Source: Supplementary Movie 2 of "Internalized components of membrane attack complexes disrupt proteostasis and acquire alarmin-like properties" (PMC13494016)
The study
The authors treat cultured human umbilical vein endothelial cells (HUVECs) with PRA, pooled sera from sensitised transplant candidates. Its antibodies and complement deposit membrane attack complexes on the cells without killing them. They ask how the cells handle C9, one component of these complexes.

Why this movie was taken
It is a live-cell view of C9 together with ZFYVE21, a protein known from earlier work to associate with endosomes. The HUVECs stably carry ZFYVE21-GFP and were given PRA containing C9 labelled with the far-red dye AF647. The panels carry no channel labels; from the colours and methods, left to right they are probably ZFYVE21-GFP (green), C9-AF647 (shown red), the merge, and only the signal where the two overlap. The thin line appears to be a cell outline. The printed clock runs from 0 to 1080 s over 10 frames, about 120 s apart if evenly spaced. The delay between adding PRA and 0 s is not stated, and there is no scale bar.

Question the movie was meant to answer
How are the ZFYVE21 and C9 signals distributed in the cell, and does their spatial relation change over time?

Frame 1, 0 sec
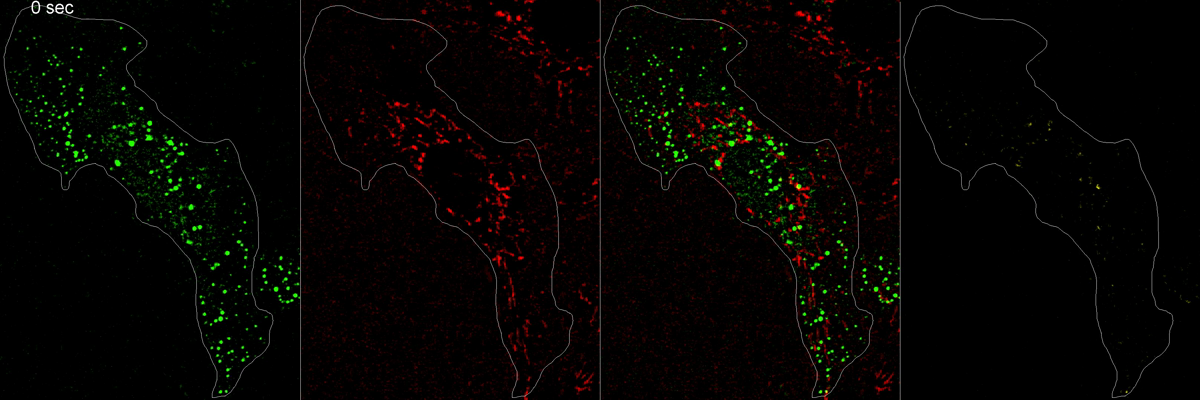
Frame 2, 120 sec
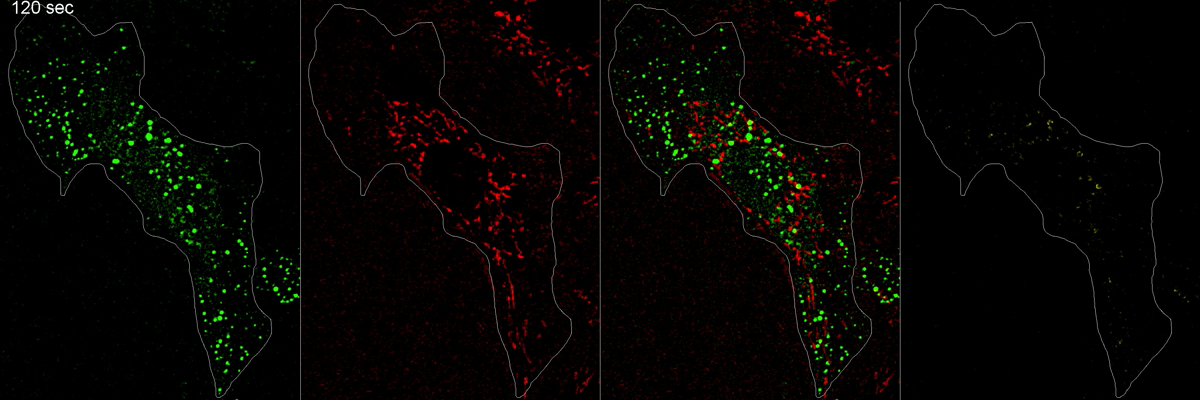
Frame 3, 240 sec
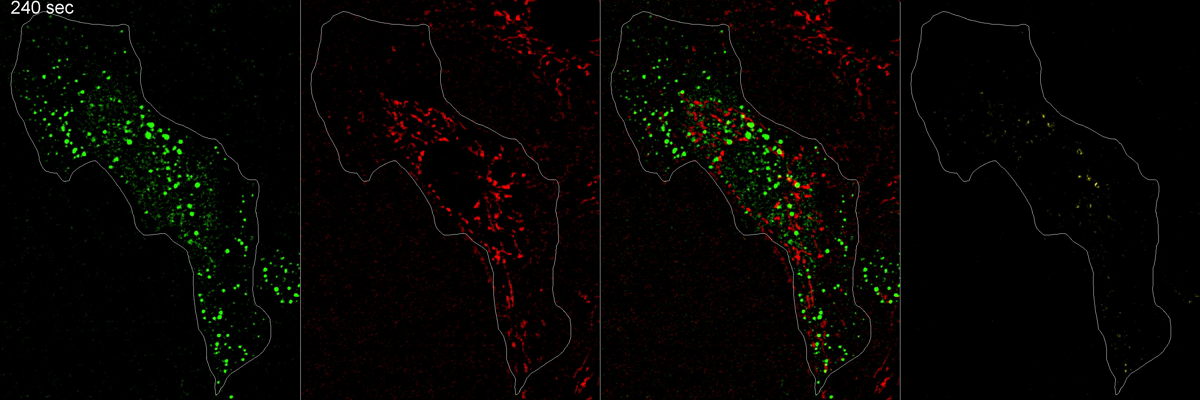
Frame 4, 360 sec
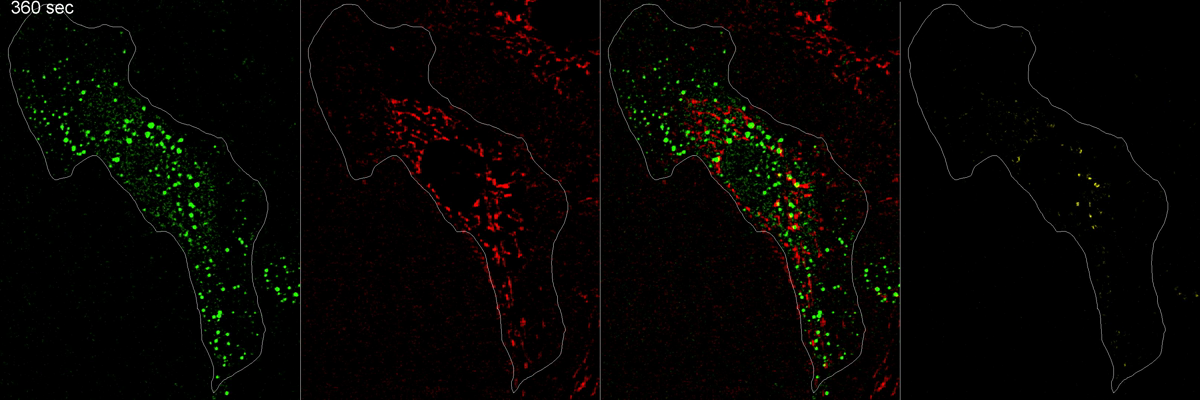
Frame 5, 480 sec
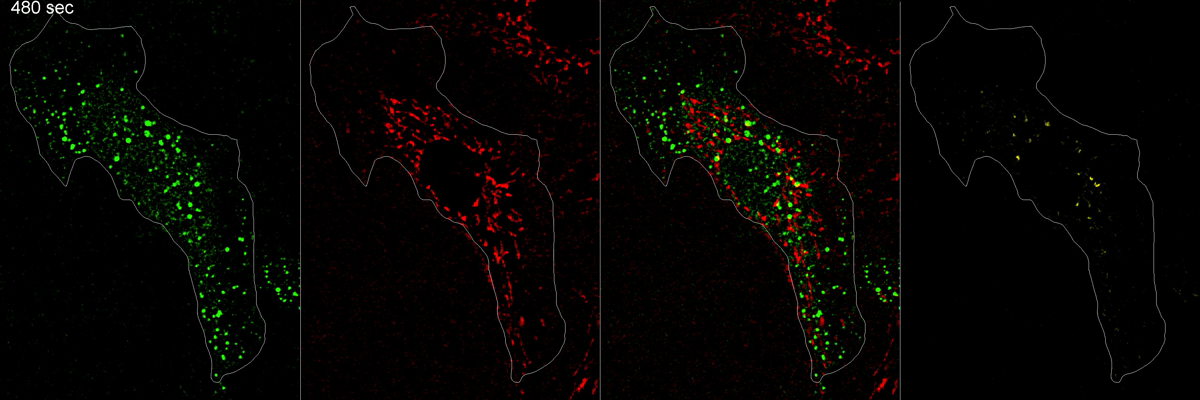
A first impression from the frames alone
C9 forms a thread and rod network like an elongated organelle in two cells, and not a punctate endosomal pattern. Seen: C9 sits in short rods, bent threads and branch-like junctions on either side of a C9-poor centre and along the extension, and the upper neighbour shows the same texture. Many threads keep their length and neighbours for 18 min and then run roughly along the cell axis. Known: membrane attack complexes internalised by endothelial cells have been placed in Rab5 endosomes, which are usually round puncta. Inference: much of the visible C9 may be in or on mitochondria or tubular endosomes, with ZFYVE21 endosomes beside it. Surface material and dye mistargeting remain possible, and the movie has no organelle marker.

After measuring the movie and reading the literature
Labelled C9 appears as rods, not dots
In one movie of endothelial cells, a far-red signal assigned to the complement protein C9 appears as short rods and bent threads around the nucleus in 10 of 10 frames, unlike the round endosomal protein beside it, but which structure it marks is untested.

First, what is missing. No organelle marker, surface strip or dye control exists for this movie, so the identity of the structures is untested. Fig. 6e, which shows this experiment, could not be opened. The sample is one movie and two cells.

What is seen: the far-red signal assigned to C9 forms short rods, bent threads and a few branches around a C9-poor nucleus and along the extension. In 10 of 10 frames C9 objects are more elongated than ZFYVE21 objects: 47-64% are over twice as long as wide, against 16-31%. Matching coverage keeps the difference in 3 of 3 frames, and the neighbouring cell alone gives 42-57%. Crowding real ZFYVE21 dots at C9 density gives 21-27%, against 53-57% observed.

Several measurements narrow the claim. The longest threads are no longer than crowding can produce, and some horizontal smear is present. Branching exceeds ZFYVE21 at one threshold but overlaps it at a stricter one. Correlation falls from 0.86 to 0.45 over 18 min, and ZFYVE21 persists almost as well. 'Rods and bent threads' is supported; 'network' and 'stable for 18 min' only in part.

Overlap with ZFYVE21 is unresolved: at or below chance in the separate panels in 10 of 10 frames, above chance in the merge panel, whose red contains some green. I ran no positive control, so this neither confirms nor refutes the paper's vesicle claim.

Movie 1 looks mainly punctate, but acid-sensitive pHrodo hides neutral compartments and that movie is smeared, so it is not a control.

The identity is inference from shape. Mitochondria lead at about 50%, then tubular endosomes or lysosomes (28%), Weibel-Palade bodies (9%), surface deposits (7%) and processing (6%). If the structures are mitochondria, dye, label or channel identity is likelier than C9 protein arriving there.

The paper describes and plots vesicles and its fixed cells show puncta. The passages and supplements read do not mention threads. The nearest paper, PMC6529429, used the same labelled C9 in the same cells and reported vesicles. Work on complement and mitochondria reports damage or fragmentation, not C9 located there. What is new is therefore only an undescribed appearance in one movie. Its use is as a caution: imaging AF647-C9 with mitochondrial, von Willebrand factor and LAMP1 markers, beside free dye and unlabelled serum, would decide it.

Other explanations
1. Tubular endosomes or lysosomes containing AF647-C9, about 28%. For: the route the paper supports, earlier AF647-C9 vesicles, and merge-panel overlap above chance. A dye not sensitive to pH could show tubules that pHrodo misses. Against: separate-panel overlap at chance, without a positive control.
2. Weibel-Palade bodies, rod-shaped HUVEC granules, about 9%. For: rod shape; an endocytosed cargo, GDPD5, can reach them (abstract only). Against: bends, occasional branches, perinuclear crowding.
3. Surface or substrate deposits, about 7%. For: elongated C9 at the cell edge when uptake is blocked (Supplementary Fig. 2e); some faint signal follows the outline of the extension. Against: the C9-poor nucleus.
4. Processing or crowding turning dots into threads, about 6%. For: background subtraction is stated, horizontal smear is present, and the longest skeletons fall within the crowding null. Against: ZFYVE21 stays rounder in the same file, and the elongated fraction exceeds every null run.

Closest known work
Nearest: PMC6529429 (opened): AF647-C9 with PRA in HUVECs. Same reagent and cell type; reports C9+Rab5+ vesicles (mean 1062 nm in cells by immuno-EM) and gates out mitochondria. Left as new: only the live rod and thread appearance, not its identity.
PMC11213201, preprint of the source (opened): AF647-C9 vesicles with ZFYVE21 and LC3B in fixed cells; no threads in passages read.
PMC10209169 (opened): same pathway; no C9 shape in hits.
PMC8506164 (opened): MAC in EEA1+ endosomes of macrophages; cites mitochondrial depolarisation in lung epithelium.
PMC9554752 (opened): sublytic MAC fragments macrophage mitochondria; an effect, not C9 located there.
PMC6467965 (opened): review; mitochondrial damage after C5b-9, role unsettled.
PMC5833442 (opened): Hsp90 and mortalin in resistance to C5b-9; no C9-on-mitochondria image in hits.
PMC11040351 (not opened, abstract): endocytosed GDPD5 reaches Weibel-Palade bodies; no C9.

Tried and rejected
Aspect ratio between movies: Movie 1 is smeared horizontally.
Hessian ridge score: C9 0.27-0.39 against ZFYVE21 0.15-0.21, but Rab5-GFP dots score 0.29-0.36, so it does not discriminate.
FWHM along against across: medians equal, only the tail longer.
Longest skeleton: within the crowding null.
Branching at threshold 120: not separable from ZFYVE21.
Separate-panel overlap as evidence against endosomes: dropped as a main claim, because there was no positive control and the merge panel disagrees.
C9 brightness over time: not interpreted, background changes.
Searches for C9 on mitochondria, dye mislocalisation and Weibel-Palade bodies gave no match for this pattern.

